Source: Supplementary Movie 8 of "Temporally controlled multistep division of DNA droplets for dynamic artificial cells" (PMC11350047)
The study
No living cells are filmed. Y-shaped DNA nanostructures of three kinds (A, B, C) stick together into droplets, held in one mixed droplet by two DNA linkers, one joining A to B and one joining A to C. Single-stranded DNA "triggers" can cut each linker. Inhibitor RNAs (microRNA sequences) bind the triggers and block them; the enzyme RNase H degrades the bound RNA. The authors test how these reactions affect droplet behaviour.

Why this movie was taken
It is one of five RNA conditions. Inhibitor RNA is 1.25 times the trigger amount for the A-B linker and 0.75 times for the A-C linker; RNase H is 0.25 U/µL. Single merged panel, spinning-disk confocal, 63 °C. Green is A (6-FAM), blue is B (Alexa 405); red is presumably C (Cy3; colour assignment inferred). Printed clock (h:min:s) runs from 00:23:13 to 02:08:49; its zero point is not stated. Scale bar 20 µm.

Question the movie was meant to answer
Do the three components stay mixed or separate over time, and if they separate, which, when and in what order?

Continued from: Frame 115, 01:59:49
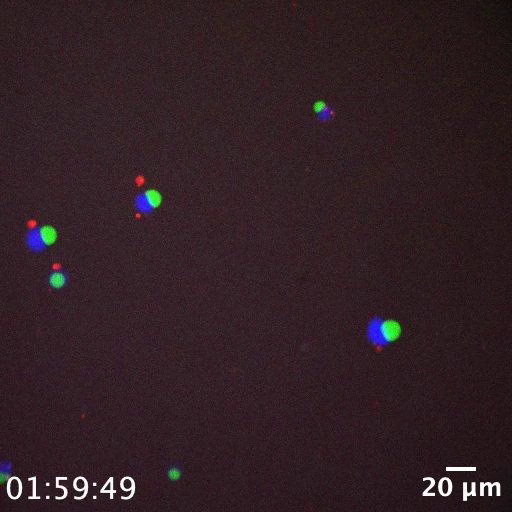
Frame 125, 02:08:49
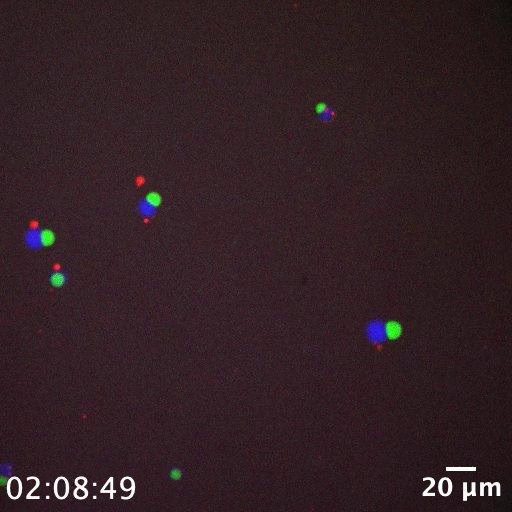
A and B are parting more fully as the contact between their lobes narrows. The right-hand body draws out most: its lobe centres move from roughly 8 to 11 µm apart over nine minutes, until the two lobes barely overlap. In the other Janus bodies the centres keep their distance, but both lobes shrink by a micrometre or so, which also narrows the contact. Continued linker cleavage probably weakens wetting between A and B, while slow dissolution probably trims both lobes; turning lobes or focus could contribute. The smallest lower-left droplet still overlaps, so stacking in depth or incomplete sorting remains possible.

Remaining C beads mostly sit against B, not A. Because no linker joins B to C, nonspecific sticking now looks likelier than residual A-C links. As the upper neighbour turns, its small bead follows the B lobe while the larger C ball stays put.

The sequence ends as predicted: C separated first, B later. That fits early free A-C trigger and delayed RNase H release of A-B trigger, but needs the other RNA conditions to test the cause.

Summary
The A-B and A-C linkers hold the Y-shaped DNA nanostructures together as one liquid network, so cutting a linker removes one partner's attraction to A. At 00:23:13 C is already patchy, but A is as bright in the patches as outside; early coarsening mainly sorts unlinked C from B. A starts to fade from the C patches at 00:33:47, and C then leaves through clefts or as whole cores. Most visible C soon forms separate spheres. For the better part of an hour the A-B network heals, fuses and rounds without clear demixing, so its linkers probably remain mostly intact.

B then sorts from A: fine mottling appears almost together in droplets of all sizes, coarsens, opens to the surface and ends in two-lobed A-B bodies whose contact narrows. The delay fits RNase H gradually freeing A-B trigger, but trigger, RNA and linkers are not seen.

The printed clock jumps back, but within each run its labels form complete one-minute series printed as if sorted as text. Restored, C extrusion runs from about 00:37 to 00:50, mottling starts near 01:37-01:39, Janus bodies are complete by about 02:09, and the movie ends near 02:18.

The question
The components do not stay mixed: C separates first, then B from A, leaving largely pure phases. The order is clear, and the restored clock puts roughly an hour between C leaving and B mottling. Many A and B lobes still touch at the end, and one small droplet still overlaps.

The start of C patchiness is missed and C's label is inferred. This movie alone cannot show that the inhibitor ratios set the order, but the paper's other conditions support it: in condition (i) C also leaves first, within minutes, and B follows near half an hour, whereas in conditions (iv) and (v) B leaves first and C second. One movie per condition was compared.

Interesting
1. C leaves by extrusion, often from dark-edged cavities, whereas B ends as an attached lobe. In condition (v), where C leaves second, it again sits in dark-edged cavities before coming out as a ball, so this mode seems to belong to C rather than to its place in the order. Different wetting of A or leftover links could explain it. Contact angles with remaining linker measured by FRET would test this.

2. Late C beads here mostly sit against B, although no linker joins them. In condition (iii) the largest C balls rest on A instead, so this is not a general C-B attraction; chance retention on whichever lobe carries the bead is as likely. Confidence is low, as few bodies are visible. Mixing pure B and C droplets without linkers or A would test it.

3. All phases shrink. The central C ball falls from about 19 to 8 µm over some 45 minutes, largely before B sorts, and the right-hand A-B body from about 22 to 14 µm during B sorting. Losing linked partners may make each network less stable at 63 °C, so it dissolves. Shrinkage is clear in the images, material loss less so because of focus. Z-stacks with dilute-phase fluorescence, plus a no-trigger control at 63 °C, would separate these.

